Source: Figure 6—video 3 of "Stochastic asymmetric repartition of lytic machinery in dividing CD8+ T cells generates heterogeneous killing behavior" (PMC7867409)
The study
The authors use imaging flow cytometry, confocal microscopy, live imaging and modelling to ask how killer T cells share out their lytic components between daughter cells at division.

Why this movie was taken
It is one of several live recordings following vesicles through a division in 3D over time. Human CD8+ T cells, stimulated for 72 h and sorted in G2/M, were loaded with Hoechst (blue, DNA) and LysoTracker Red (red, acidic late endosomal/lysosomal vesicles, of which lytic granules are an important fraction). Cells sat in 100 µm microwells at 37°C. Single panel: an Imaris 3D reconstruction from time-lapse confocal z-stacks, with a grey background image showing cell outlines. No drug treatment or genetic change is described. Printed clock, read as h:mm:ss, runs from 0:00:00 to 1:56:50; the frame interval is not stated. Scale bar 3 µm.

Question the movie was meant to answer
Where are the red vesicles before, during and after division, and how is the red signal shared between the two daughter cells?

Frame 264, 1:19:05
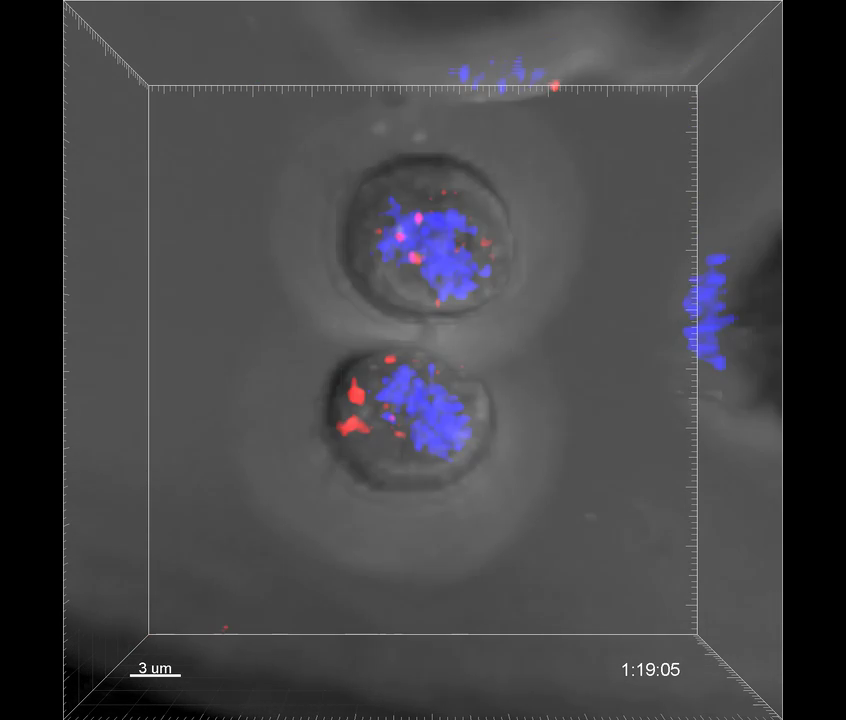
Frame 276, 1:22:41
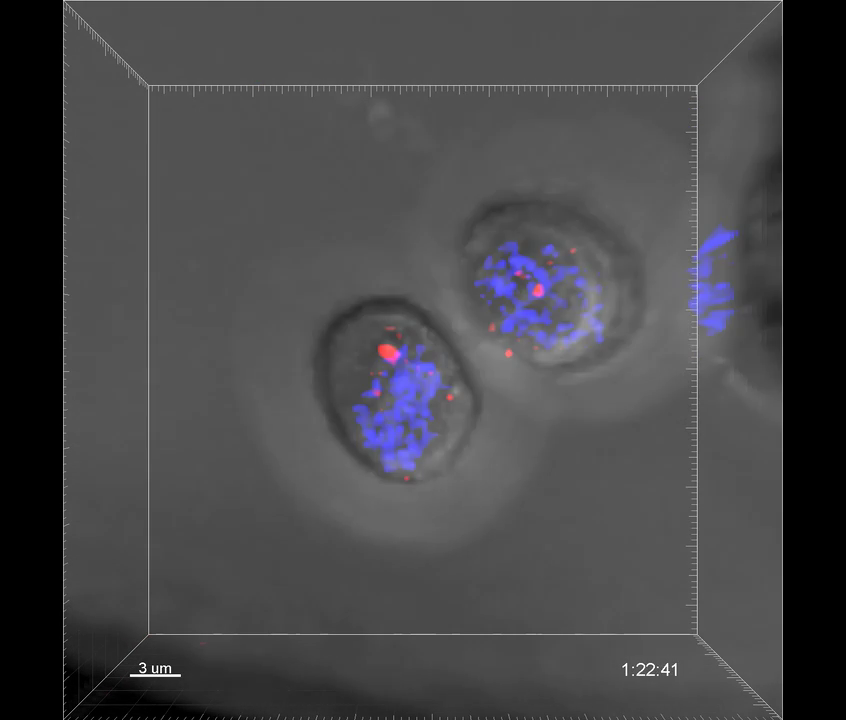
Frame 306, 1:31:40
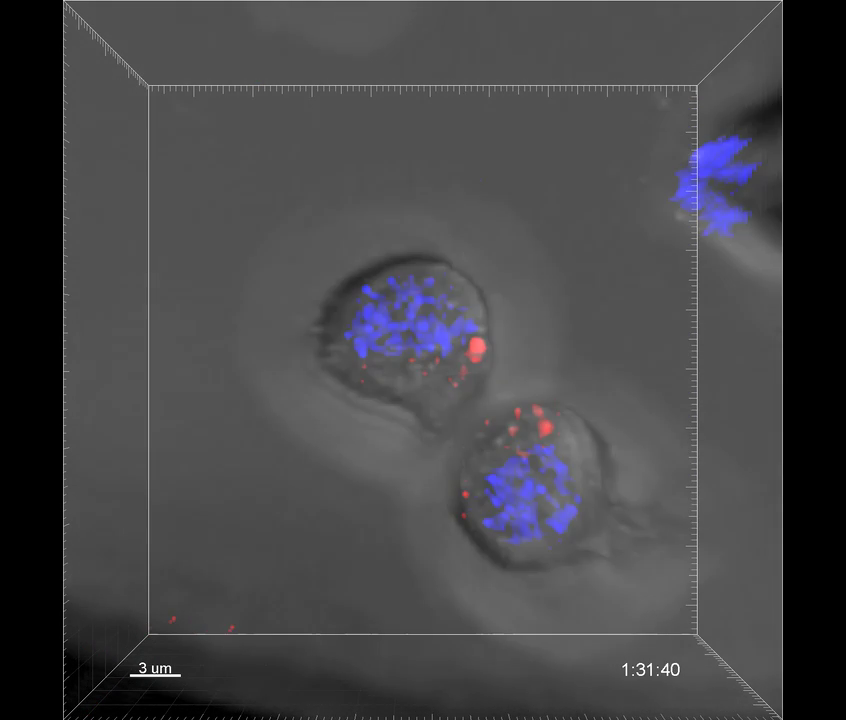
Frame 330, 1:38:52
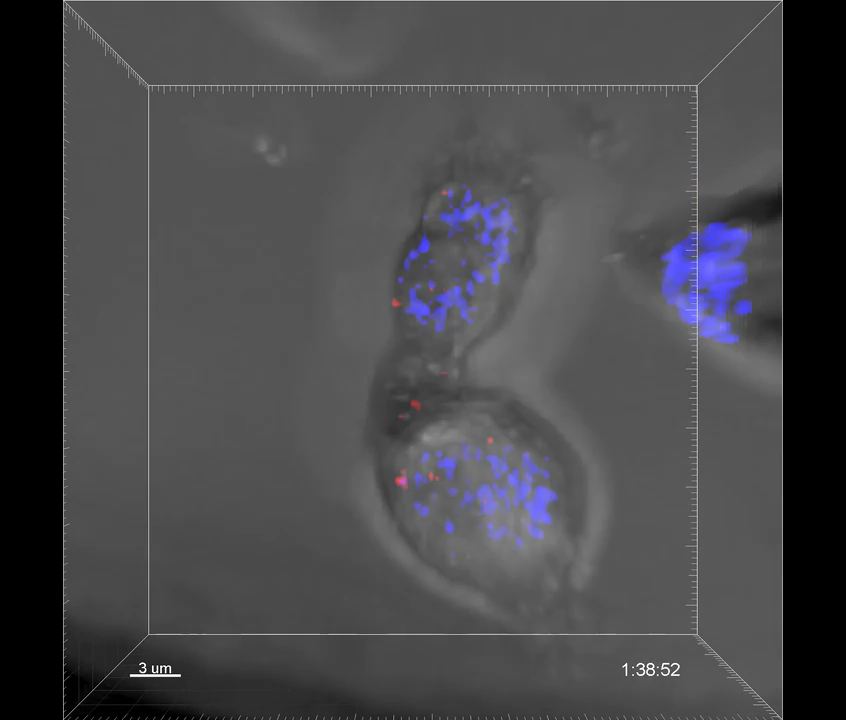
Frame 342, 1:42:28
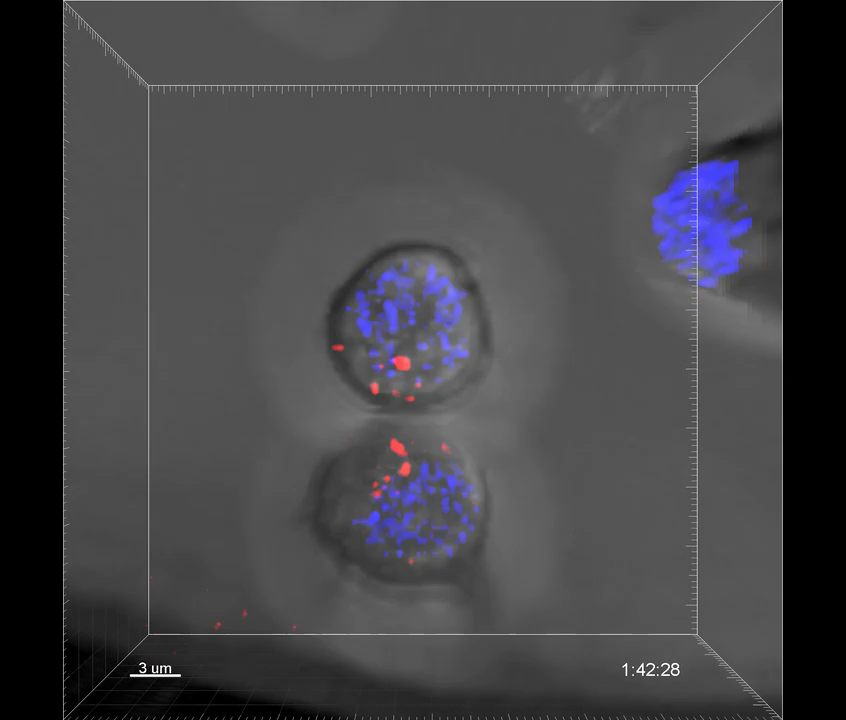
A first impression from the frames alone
The daughter pair turns in one dominant direction through most of a full circle while staying in contact. Seen in frames: using the daughter identities in my notes, the line from the first daughter to its sister wobbles by about 30° between 1:08 and 1:19. It then turns clockwise in this view: about 85° at 1:19:05, 35° at 1:22:41, 5° at 1:26, -5° at 1:29:53, -48° at 1:31:40, -33° at 1:35, -85° at 1:38:52, -92° at 1:42, -122° at 1:46, -149° at 1:49:39, near -180° at 1:53 and about -220° at the end. That is roughly 300° in 38 minutes (approximate readings by eye), with one back-step of about 15° at 1:31-1:35. The notes treated these as separate swings and missed the common direction. The third cell stays on the same side of the field, so a turning camera view is not the cause. Established: leukocyte-like cells can show left-right bias in polarity, and confined pairs of some cell types rotate together. Inference: two cells joined at their rears, each crawling with the same sideways bias, would turn the pair. Fluid flow in the well, chance, or steering by the neighbour could do the same. With one pair, chance direction cannot be excluded, and absolute handedness depends on whether the stack is viewed from above or below.

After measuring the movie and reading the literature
Newborn killer T cell pair turns mostly clockwise
After one killer T cell divided, its two daughters stayed side by side and turned about 300 degrees, mostly clockwise on screen, in 38 minutes; none of three other pairs measured did the same, so this is one case and its cause is untested.

First, what could not be tested: flow (no beads), the link between the cells (no membrane or midbody marker), true 3D angles (only rendered views) and drugs. Cause is therefore inference throughout.

A killer T cell divides at about 1:06 and its two daughters stay side by side to the end. The first reader said the pair then turns mostly one way through most of a circle. In this pair (1 of 1 in the movie) that is correct. The line between nuclei, measured at every real time point, one per 108 s, turns 306° clockwise on screen from 1:19 to 1:57, with 17 of 21 steps clockwise. Earlier it only wobbles (net +29°). The reader missed a 25° back-step at 1:26-1:28. The frame, well edge and neighbour do not rotate. No step exceeds 54°, so a label swap is unlikely, but one swap would reduce the net to 126°, and vesicle content cannot confirm identity.

A random walk with the same step sizes gives about 114°; p is 0.004 from the chosen start, 0.017 from first separation and 0.009 with a floating start. Removing the three largest steps leaves p = 0.034. So this pair has a modest bias. Against smooth rotation, successive steps are negatively correlated.

The reader's mechanism, a shared sideways bias in crawling, is not supported by the other pairs. None of three others turned clockwise persistently. In video 5, one adjacent pair went 74° clockwise, then reversed to end 84° counter-clockwise (p = 0.40); another, while separating, reached 98° counter-clockwise, then fell back to 65° (p = 0.39). Video 4 gives 18° clockwise in 7 minutes. These short tracks have little power, and video 5 came from another microscope with unknown viewing side.

The cells' look suggests an ordinary cause. From about 1:31 they alternate between round and stretched, tails meeting and ruffled fronts outward, and 13 of the last 15 steps are clockwise. Two crawling cells held at their rears would swing about the joint. Steady flow is made less likely, not excluded, by a weak test on the mother (16 of 36 steps usable, no net turn).

The paper does not mention it in the parts searched. Figure 6C stops before the turn; Figure 6-figure supplement 1B shows a video 5 pair changing angle without comment. Nearest opened paper, PMC3954838, follows dividing T cells but the passages found do not describe pair turning. The observation stands for one pair; it is not evidence for handedness in T cells.

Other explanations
(1) Persistent rotation beyond chance with random sign between pairs (about 14%). For: 17 of 21 steps one way in this pair. Against: negative step correlation; 0 of 3 other pairs sustained (p about 0.4 in the two long ones). (2) Fixed left-right bias of T cells (about 4%). For: this pair, and the 18° in video 4. Against: both video 5 pairs end counter-clockwise, though on another microscope with unknown view side. (3) Flow or mechanical disturbance (about 7%). For: cells shift several µm between samples. Against: the mother showed no net turn in 16 usable of 36 steps (mean -2°, median -5°, 9 negative, 6 positive); a weak test, since 20 steps matched poorly. Not excluded. (4) Swapped labels or reconstruction rotation (about 3%). Frame, well edge and neighbour stay put; a swap needs a jump over 120° in 108 s. (5) Projection of 3D tumbling (about 2% as the whole cause): cells overlap in z at 1:06 and 1:38, so some angles are affected.

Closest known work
Nearest opened paper: PMC3954838 (keyword passages), live CD4 T cell division on synapse arrays; same: dividing T cells and motility; differs: the passages found do not describe sister pairs turning. Also opened by keyword: PMC9803321, a cell doublet model; no match for rotat or chiral. Abstracts only: PMC10942803 and PMC6527183, handedness of myoblasts and endothelial cells on micropatterns; PMC4686989 and PMC9943890, coherent rotation of epithelial groups. From memory only: rotating epithelial doublets, not retrieved by two searches. What is left as new: one measured lymphocyte sister pair that turns about 300°; no such report was found in ten searches of openly licensed abstracts.

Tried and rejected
Identity from red content: ratios fluctuate too much. Mother rotation by red angular profile: 16 of 36 steps usable, no consistent turn; several early steps were counter-clockwise. Video 5 pair B merged in automatic segmentation, so split by two-cluster fitting; pair A uses centroids from a check. Debris as a flow tracer: not trackable between stacks. Videos 1 and 2: too short after division. A third group of nuclei in video 5, of unclear parentage, was not measured.

